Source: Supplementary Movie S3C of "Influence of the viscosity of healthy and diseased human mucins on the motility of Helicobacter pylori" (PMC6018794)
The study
The authors measure the microrheology of purified human gastric mucins (surface, gland and one tumour sample) by particle tracking, and track H. pylori in them. Wild-type strain J99 and a mutant lacking the adhesins BabA and SabA are compared, with culture broth and porcine gastric mucin (PGM) as reference media.

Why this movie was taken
It is the sample video of wild-type J99 in PGM, one of the reference media. Bacteria from liquid culture were mixed at 10% by volume into 15 mg/ml PGM, incubated at 37 °C, sealed between slide and coverslip, and imaged at mid-plane at room temperature. Single panel, phase contrast, 40x objective, no fluorescent marker. About 33 frames per second; the printed clock runs from 0.03 to 9.00 s. Printed scale bar 15 µm. The incubation time and pH of this particular clip are not stated.

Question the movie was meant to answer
How, if at all, do individual wild-type bacteria move in PGM, and how does this vary between cells and over time?

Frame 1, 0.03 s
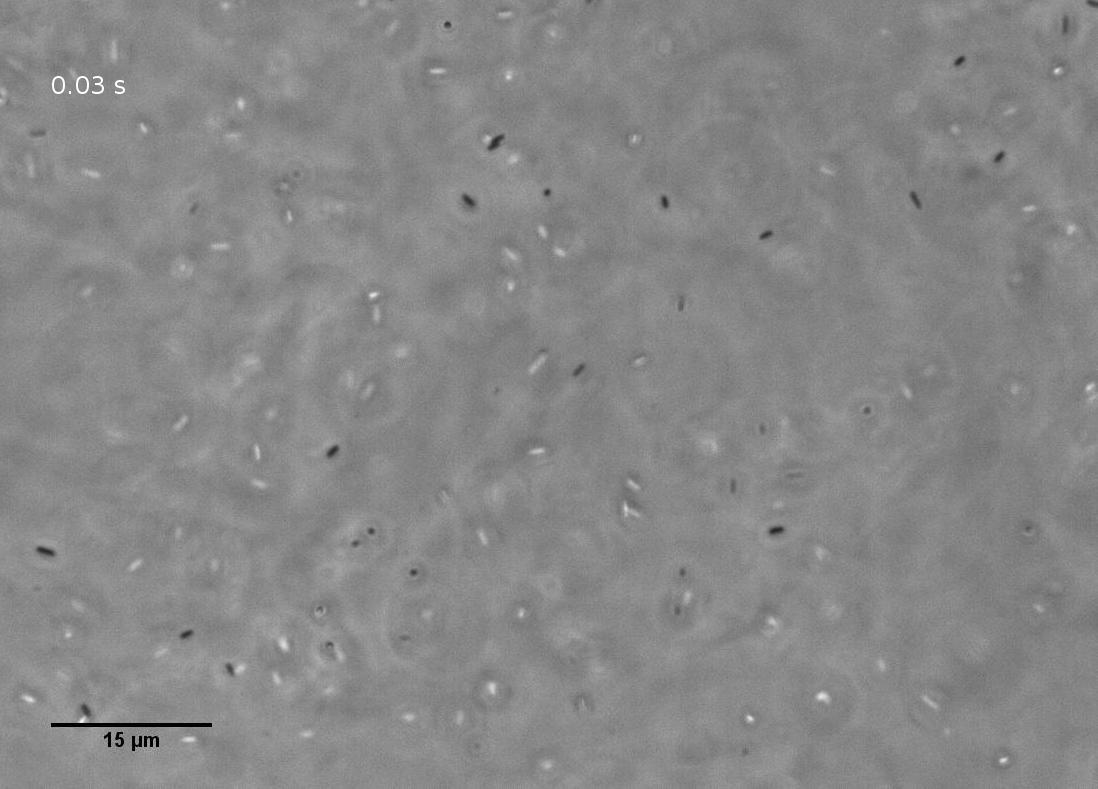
Each short rod is a *Helicobacter pylori* cell suspended in porcine gastric mucin, a polymer solution of large, heavily glycosylated proteins. From other work, this helical bacterium swims with a bundle of sheathed flagella at one pole. Rotary motors powered by the proton motive force turn the bundle, the body counter-rotates, and reversing the motors makes the cell back up along its path. Urease normally helps by making ammonia from urea: mucin gels in acid and loosens as pH rises, so flagella can push through it. The pH here is unknown. Wild-type J99 also carries the adhesins BabA and SabA, which can bind mucin glycans and might tether or slow cells. The clip therefore tests whether propulsion overcomes viscous drag, gel trapping and possible binding, cell by cell.

At the start, the bacteria are well dispersed, mostly single with a few close pairs, and show no large clumps. They point in many directions, with no shared alignment that would suggest flow. Dark rods about 2 µm long lie near focus, compact dots are probably cells seen end-on, and bright or ringed cells sit at other depths, so the population fills the mucin in three dimensions. Flagella and helical twist are unresolved, and one frame cannot separate swimmers from stalled cells.

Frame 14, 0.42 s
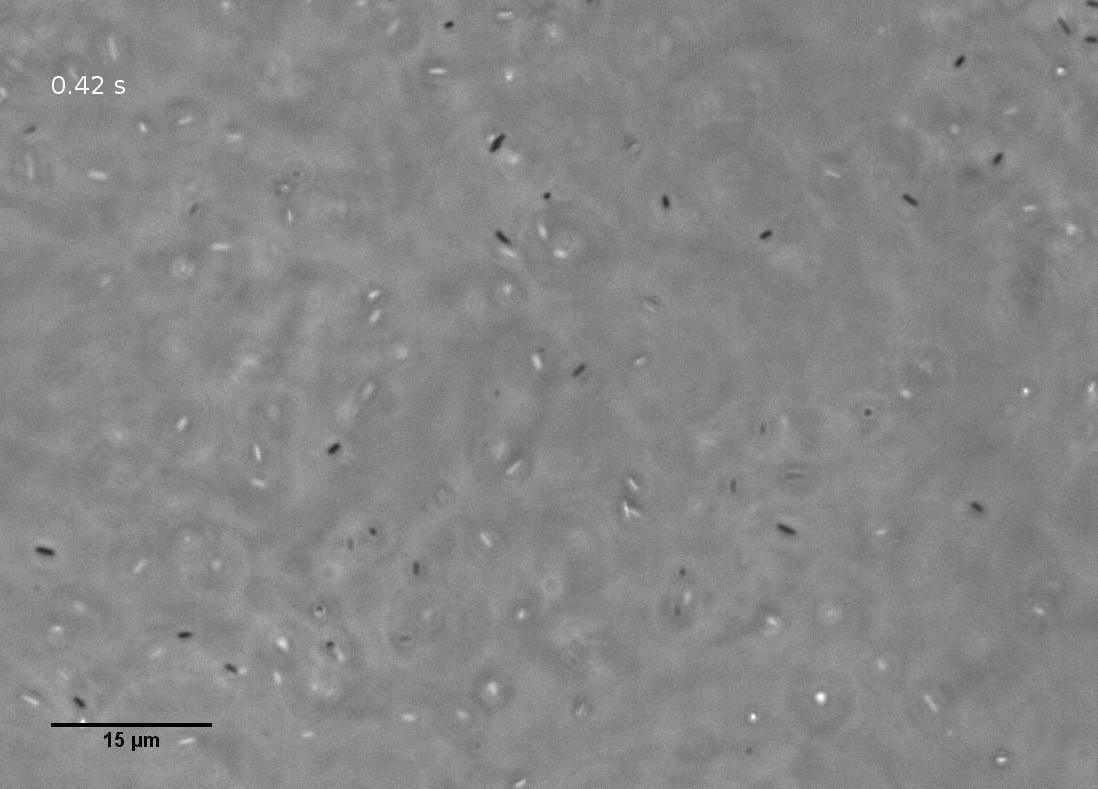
The mucin lets some bacteria swim while many neighbours make little headway. One dark rod near the top centre advances about 4.6 µm along its long axis in 0.39 s, roughly 12 µm/s, and a cell right of centre travels a similar distance in another direction as it comes into focus. Cells beside them barely shift, so flow cannot explain this, and such steady runs far exceed Brownian motion. Flagellar thrust is therefore probably overcoming drag. A third cell turns as it moves, at an apparent 7 µm/s; motion in depth is missed.

Other cells rotate almost in place: one rod near the upper right swings, and a compact dot in the lower left-centre tips into a rod, supporting the end-on interpretation. Rotational diffusion or weak flagellar torque could do this, so these cells are not rigidly held. The nearly still cells may have idle motors, be trapped, or be tethered by adhesins; no reversal is clear yet.

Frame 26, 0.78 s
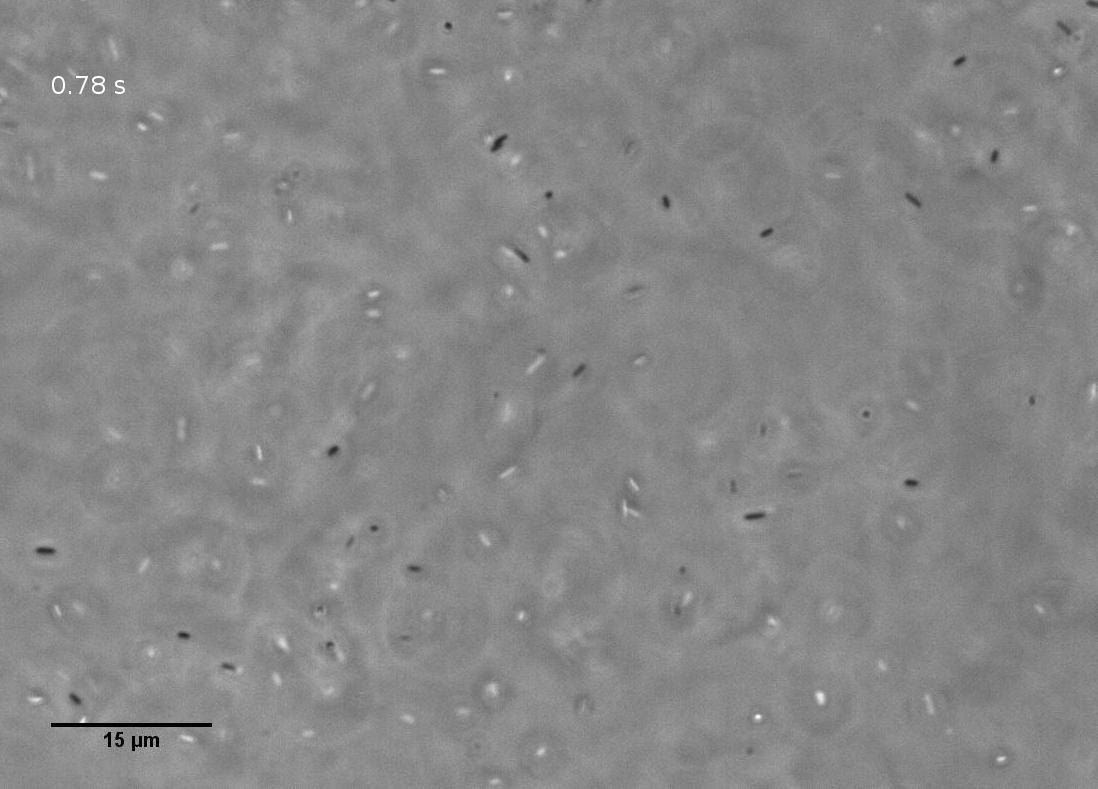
The fastest swimmer holds a nearly straight run: a dark rod right of centre covers about 6.6 µm in 0.36 s, roughly 18 µm/s, with no pause or reversal. This suggests continuous flagellar drive through mucin that locally behaves as a liquid. A nearby rod averages about 9 µm/s, then stops advancing and tilts by some 30° at the end. A motor change or local obstacle could cause that, but one brief turn does not establish a reversal. Near the top centre, another rod advances more slowly while its axis wobbles, as an unsteady counter-rotating body might.

Other bacteria turn without travelling. A bright rod near the centre swings through nearly a right angle within about 0.12 s and then holds its angle, while a dark rod below and to its left turns more gradually. Thrust without escape could explain this; so could diffusion of an out-of-plane rod, whose projected angle shifts easily. In other work, *H. pylori* in acid-gelled PGM rotate without advancing, but the swimmers here argue against uniform gelation. Many neighbours remain nearly still.

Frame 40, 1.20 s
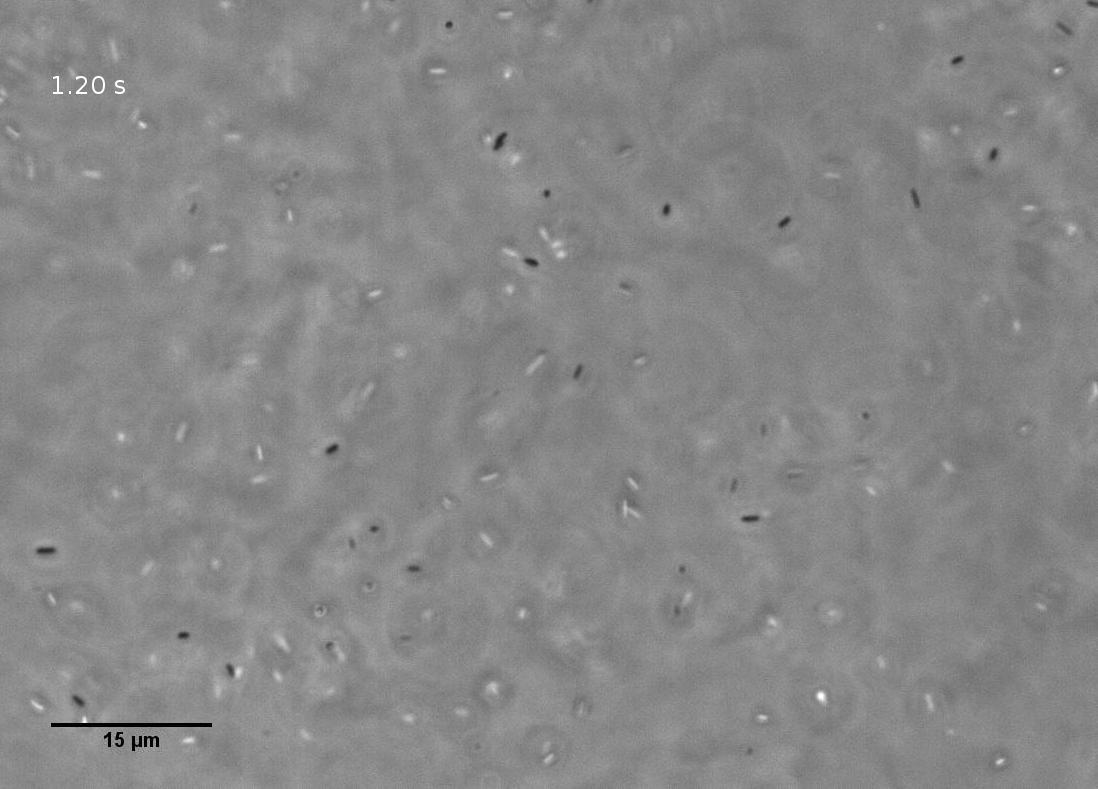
One swimmer now backs up along its own path and then resumes, the first clear reversals here. The dark rod right of centre, which had just run at about 9 µm/s, retreats along its long axis by about 1 µm from near 0.78 s, stalls at about 0.93-1.05 s, then drives back over the same line at roughly 9 µm/s until it slightly passes its earlier turning point. Its body never turns around. Two motor reversals, switching the polar flagella between pushing and pulling, probably explain this. Elastic recoil of the mucin might give the short retreat, but not the powered return.

Propulsion also switches on: a dark rod above it stays put until about 0.93 s, then moves about 2 µm along its axis at 7 µm/s, so an immobile cell need not be permanently trapped or tethered. Another rod runs at about 17 µm/s, then fades out of focus; its later apparent slowing may be motion in depth.

A rod farther up turns about 30° in place only after 1.14 s. Many neighbours hold position, so activity remains strongly cell-specific.

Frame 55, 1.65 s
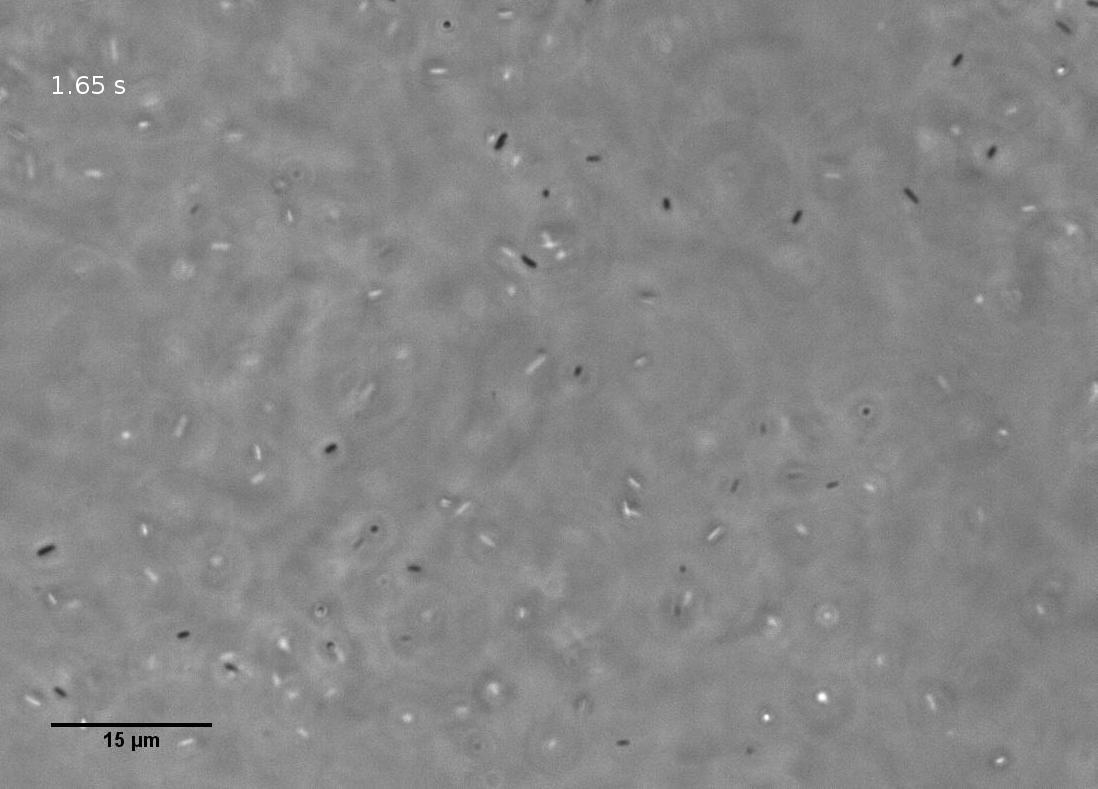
Individual bacteria now switch between running, turning and stopping within fractions of a second, so propulsion is intermittent. Below centre, a bright rod creeps about 1 µm, swings from nearly horizontal to upright in place between 1.29 and 1.41 s, then leaves on a new heading at about 12 µm/s. This run-reorient-run sequence probably reflects a change in flagellar drive, although a mucin obstacle could also deflect it. Near the top centre, a rod swims into focus at about 14 µm/s, slows, and is stationary from about 1.50 s while staying sharp, so motion in depth does not readily explain the stop.

Another dark rod to its right advances about 2.3 µm by 1.59 s, then jumps back about 1.2 µm within 0.06 s as its axis steepens, probably a second reversal.

A dark rod beside a bright group rocks repeatedly through large angles without leaving. The repetition favours motor torque over rotational diffusion, with the cell perhaps trapped or tethered; adhesin binding remains untested here. Many neighbours still barely move.

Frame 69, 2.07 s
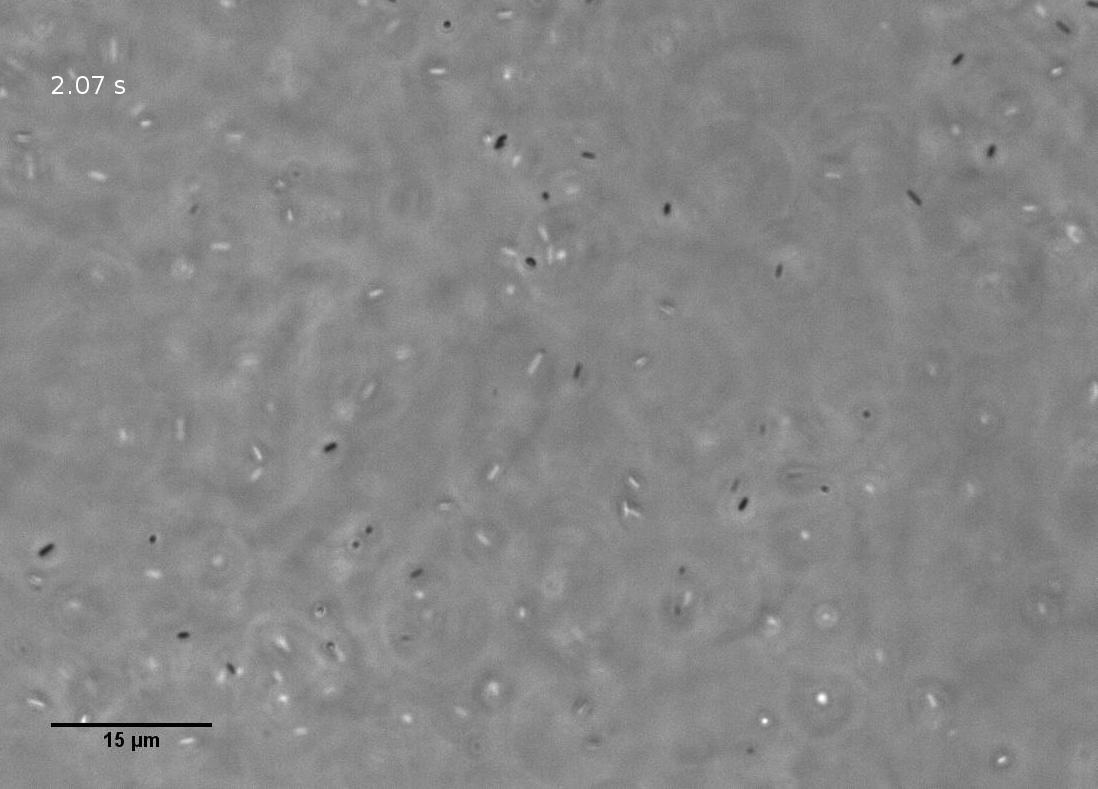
A bright rod below and left of centre gives the clearest back-and-forth switch so far. It slides about 1 µm along its axis until 1.80 s, then, without first turning around, runs the opposite way for about 5 µm at roughly 20 µm/s. Motor reversal best explains this, because elastic recoil could not carry it so far past its starting point. The unequal speeds could reflect pushing versus pulling by the polar flagella, but also unseen tilt.

The rod right of centre that jumped back before 1.65 s pauses briefly, then runs about 5 µm at nearly 14 µm/s, its axis swinging either side of its path. This repeated wobble fits a counter-rotating body.

Farther down, probably the same rod that reversed twice near 0.8-1.05 s now switches again. At about 1.65 s it stops sliding and backs along its axis for nearly 4 µm at about 11 µm/s, going from bright to dark, so it is also changing depth. It stalls in sharp focus near 2.01 s. One cell can therefore reverse several times within two seconds.

The rod beside the bright group keeps swinging and tipping end-on without escaping, strengthening the case for a motor-driven but held cell. Many others remain nearly still.

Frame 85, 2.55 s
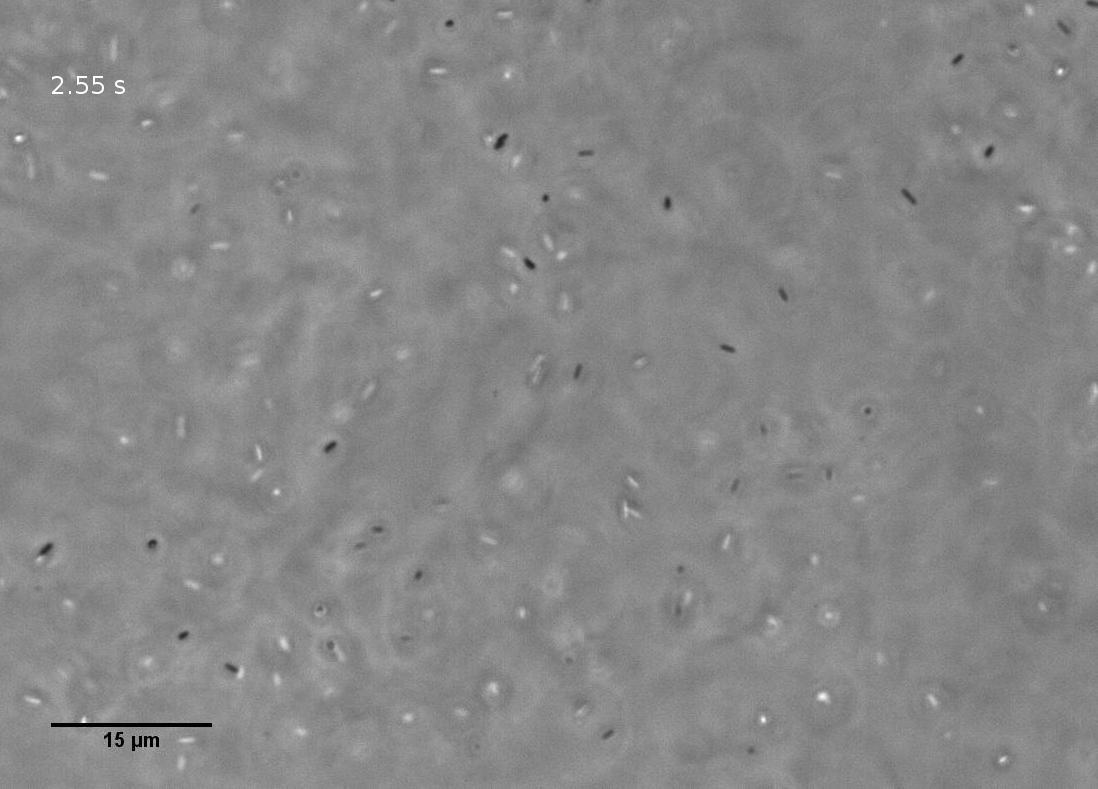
The mucin sustains long, uninterrupted runs, so trapping does not limit every cell. The bright rod left of centre that reversed near 1.80 s stays on its new heading, covering about 10 µm at a near-constant 20 µm/s until it overlaps a nearly still bright rod in projection. That steadiness fits flagellar drive against viscous drag, with local mucin behaving like a liquid.

Another rod, right of centre, swims about 6.6 µm at 14 µm/s while coming into focus, its axis tilting about its path. A third, farther down and probably the cell that stalled near 2.01 s, waits until about 2.16 s, darts roughly 3 µm as it turns from dark to bright, then slows almost to a stop by 2.40 s. It has changed depth, so residual motion along the optical axis could be missed.

Two neighbouring cells, lower left-centre, tip from end-on dots into rods one after the other while barely moving; diffusion or weak torque could explain this. The rod beside the bright group still rocks without escaping.

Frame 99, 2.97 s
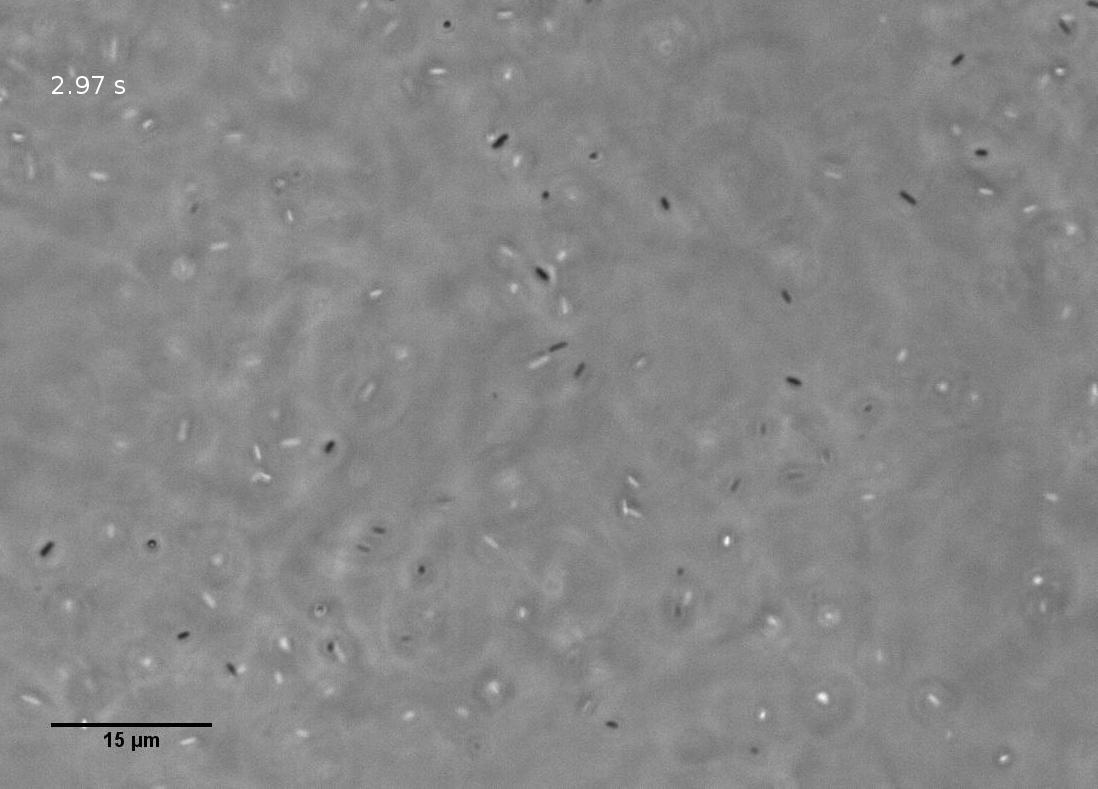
Flagellar drive reverses in one fast swimmer while carrying others steadily through the mucin. The swimmer that overlapped a still bright cell does not stop there. It emerges on the far side as a dark rod, lies pole to pole with that neighbour at about 2.76 s, and swims on at some 12 µm/s until 2.85 s. It then backs toward the neighbour by about 1.7 µm before 2.97 s, without turning its body around. Motor reversal explains this better than trapping or adhesion, because the cell leaves the neighbour and returns while the neighbour stays put.

The rod right of centre holds an almost straight run of about 7 µm at a steady 16 µm/s. Another swims into focus at about 14 µm/s, passing close to a dark rod left of centre that hardly moves, so local drag alone does not explain why that neighbour stays put.

The rocking rod beside the bright group begins to advance after about 2.82 s, covering roughly 1.5 µm along its axis. Any tether or trap there was therefore temporary or loose. Upper right, another rod swings some 40° and returns within 0.3 s without leaving, which could be weak torque or diffusion. Many others remain nearly still.

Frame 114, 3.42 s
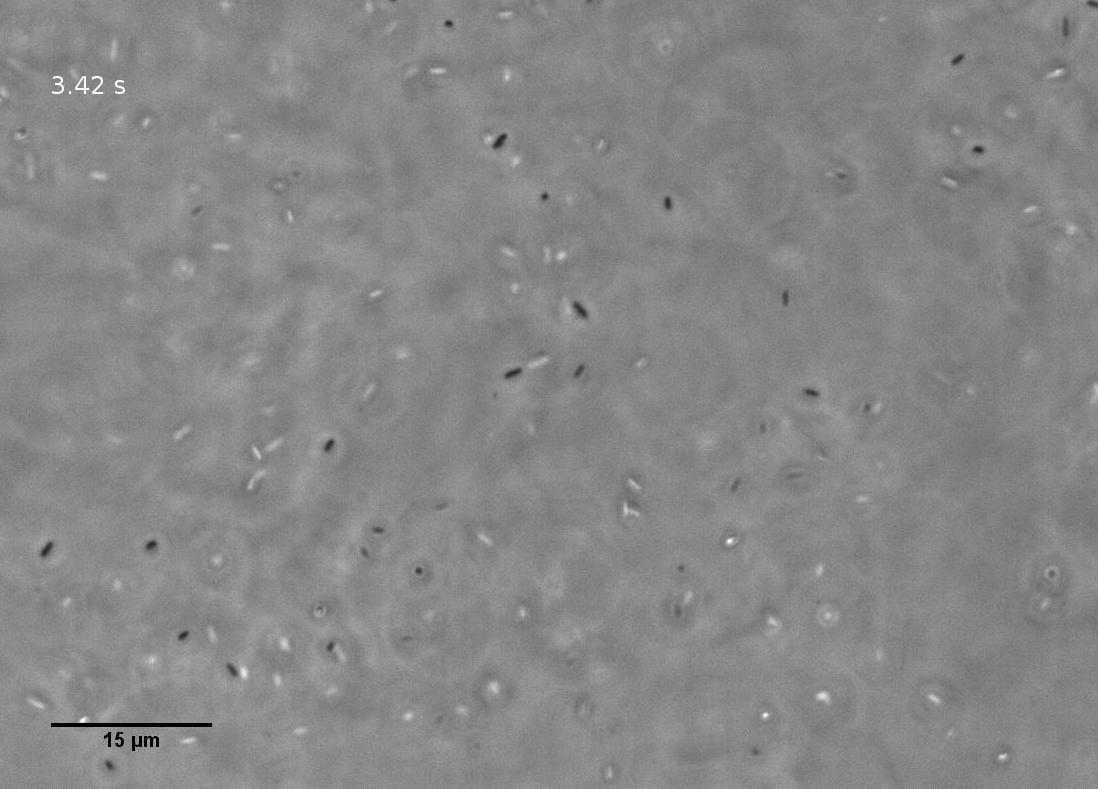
One swimmer now reverses and another extends its retreat, and each pole-first withdrawal strengthens the case for flagellar motor switching. A dark rod right of centre advances about 3.4 µm until about 3.27 s, then retraces some 1.5 µm at roughly 8-10 µm/s without turning its body. Near the centre, the dark rod that had begun backing toward its still bright neighbour continues along its axis at about 11 µm/s and passes right across it. The bright cell is not displaced, so they probably lie at different depths, and the retreat goes far beyond what recoil could supply.

The formerly rocking rod has fully escaped the bright group, covering about 3.5 µm by 3.21 s, then slowing by about half. Upper right, another rod runs near 20 µm/s before losing focus.

One lower left-centre cell tips from an end-on dot into a rod and back while barely travelling, as weak torque or rotational diffusion could produce. Several sharp dark rods still hold position, so propulsion remains cell-specific.

